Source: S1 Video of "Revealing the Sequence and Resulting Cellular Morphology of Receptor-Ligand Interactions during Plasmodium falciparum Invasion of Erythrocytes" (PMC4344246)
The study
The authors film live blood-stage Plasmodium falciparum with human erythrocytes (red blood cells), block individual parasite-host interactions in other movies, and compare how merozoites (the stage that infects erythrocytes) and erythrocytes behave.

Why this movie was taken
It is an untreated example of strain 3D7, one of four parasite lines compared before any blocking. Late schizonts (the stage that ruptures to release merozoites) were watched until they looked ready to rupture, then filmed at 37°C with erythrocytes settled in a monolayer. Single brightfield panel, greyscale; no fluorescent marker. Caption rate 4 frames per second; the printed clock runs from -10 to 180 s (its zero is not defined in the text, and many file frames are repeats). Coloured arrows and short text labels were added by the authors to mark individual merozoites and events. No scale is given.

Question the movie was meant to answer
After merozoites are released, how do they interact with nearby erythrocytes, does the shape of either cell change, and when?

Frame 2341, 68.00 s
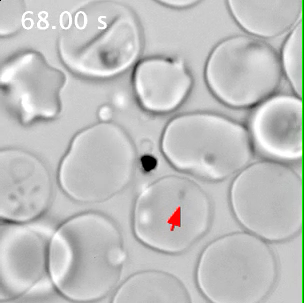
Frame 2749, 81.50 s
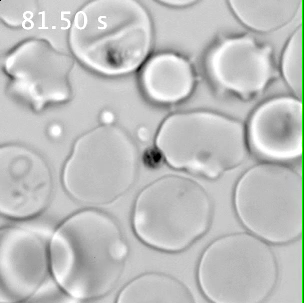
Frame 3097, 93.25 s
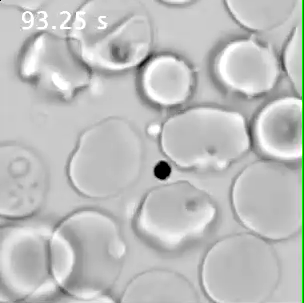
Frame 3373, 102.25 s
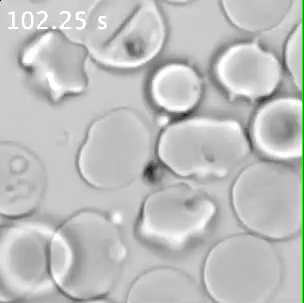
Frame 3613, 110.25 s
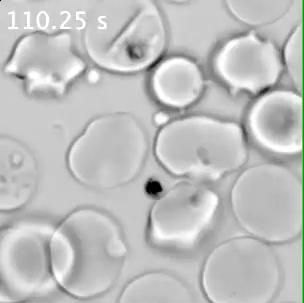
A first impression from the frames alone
One invaded host answers with a single hollow at the entry site, which later flattens. Seen: the green-arrowed parasite is a dark spot just inside a smooth margin by about 44 s ('Inv E' 46.5 s). From about 61.5 s a bright round hollow occupies that place. It lengthens into a shallow notch by about 118-127 s and is almost gone by 150-180 s. The rest of the cell never spikes, and no 'EC' label is seen. Inference: the roughly 15 s delay is close to that of the crenating hosts, so this may be echinocytosis confined to the entry site, perhaps because less rhoptry material spread or this membrane was less responsive. Alternatives are partial expulsion of the parasite, a merozoite settling on top, or restraint from the overlapping cell. The later crescent shape and the authors' 'Ring' call at 123.5 s argue against a simple attached merozoite.

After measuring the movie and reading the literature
One invaded red cell may react only locally
In one of five invaded red cells in this film, a single bright dimple or blister formed at the malaria parasite's entry site about 15 seconds after entry and later flattened, and no spikes were seen on the visible rest of that cell.

What cannot be tested comes first: a single brightfield plane cannot show whether the bright body is membrane or parasite, and the outline measurement did not cleanly separate this host from a spiky neighbour at 85-106 s.

After a malaria merozoite enters a red cell, the host usually shrinks and grows spikes (echinocytosis). In S1 Video four of five invaded hosts do so. The green-arrowed host, one of five, does something smaller.

What is seen. The parasite is a dark spot inside a smooth margin until 60.7 s, with the authors' 'Inv E' at 46.5 s. At 61.0-61.3 s the spot is lost and a bright patch appears at the margin, growing over two seconds into a round body. No free merozoite approaches. The body is 11-13 px wide, overlapping free merozoites. It becomes a wedge from about 117 s and fades after about 140 s. No spikes are visible elsewhere on this cell, but that rests mainly on viewing: only 170 degrees of the rim were traced, and roughness away from the site rose to 0.89 px at 85-95 s, partly through mistracing. 'Hollow' is not established: the outline bulges outward about 2 px at 96-111 s and dips at 118-130 s, with 1.2 px of inward offset already present before the event.

What is inferred. A weak echinocytosis at the entry side is the best guess, at about even odds. The 15 s delay lies within the published 3D7 range and near the red host's 17.5 s. The yellow host starts with a bright notch beside its visible parasite and is labelled 'EC'. Against this, such local onset was found in only one of three hosts zoomed; the red host starts away from its parasite, and the yellow notch is narrower than the green body. The main rival, a parasite in an unsealed pocket, gains from the spot's disappearance and the body's size; visible pores and ejection are published, though ejection is reported after echinocytosis. The authors' 'Ring' arrow at 123.5 s points at the crescent, so it may be a reading of the same object. Causes such as less rhoptry material are untested.

The source states that about a quarter of 3D7 invasions lack echinocytosis. Figs 1, 2, 5 and 6 show no such body; Figs 3 and 4, the tables and S1 Fig could not be opened. No clear repeat was seen in five other movies, mostly viewed as sheets. What remains new is one cell.

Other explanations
1) Parasite in an incompletely sealed pocket or partly expelled (about 28%). For: the dark spot is lost within 0.3-0.6 s of the bright patch appearing 8-10 px away; sizes overlap; outward bulge; visible pores and ejection are published. Against: gradual growth from the margin, nothing leaves, later wedge, authors' 'Ring' label, published ejection follows complete echinocytosis. 2) The bright body is the intracellular parasite with changed focus, or becoming a ring (about 15%). For: the authors' 'Ring' arrow points at it; the red parasite goes from bright to dark between 60 and 68 s. Against: local outline change; the yellow and red parasites stay dark after entry. 3) A second merozoite settling on top (about 4%): none arrives in kept frames 1961-2191, but arrival along the optical axis is not excluded. 4) Restraint by the overlapping cell as sole cause (about 3%): does not explain why a body forms; may limit spread. 5) Codec or annotation artefact (<1%): coherent band for 80 s.

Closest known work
Nearest: PMC4344246 (opened passages), the source: about 23% of 3D7 invasions without EC; the movie itself shows this event unlabelled. PMC7644091 (opened passages): 'Type B' failures, 13 of 333 control events, merozoite ejected after echinocytosis, sometimes with the invasion pore visible until ejection; same in a persistent entry-site feature, differs in ending in ejection. PMC8206130 (opened passages): 3D light-sheet, echinocytosis linked to membrane remodelling, shape change starting right after invasion, late ejection in cholesterol-depleted cells. PMC7723409 (opened passages): SUB2 and sealing; failure leads to rounding and lysis, not seen here. PMC8184214 (opened passages): quantifies how often echinocytosis occurs. Left as new: only the description of one host with a lone, transient entry-site body on the usual EC delay.

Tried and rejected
Late-landing merozoite: none arrives in frames 1961-2191. Artefact: rejected by the coherent band. Permanent inward hollow: not supported, the outline residual changes sign. Dark core inside the body at 96-104 s: the averaged inward profile falls monotonically from 221 to 184, so no retained parasite was shown there; this also fails to support the favoured reading. First contour traces with a wrong centre discarded. Roughness comparison is inconclusive for 85-106 s.

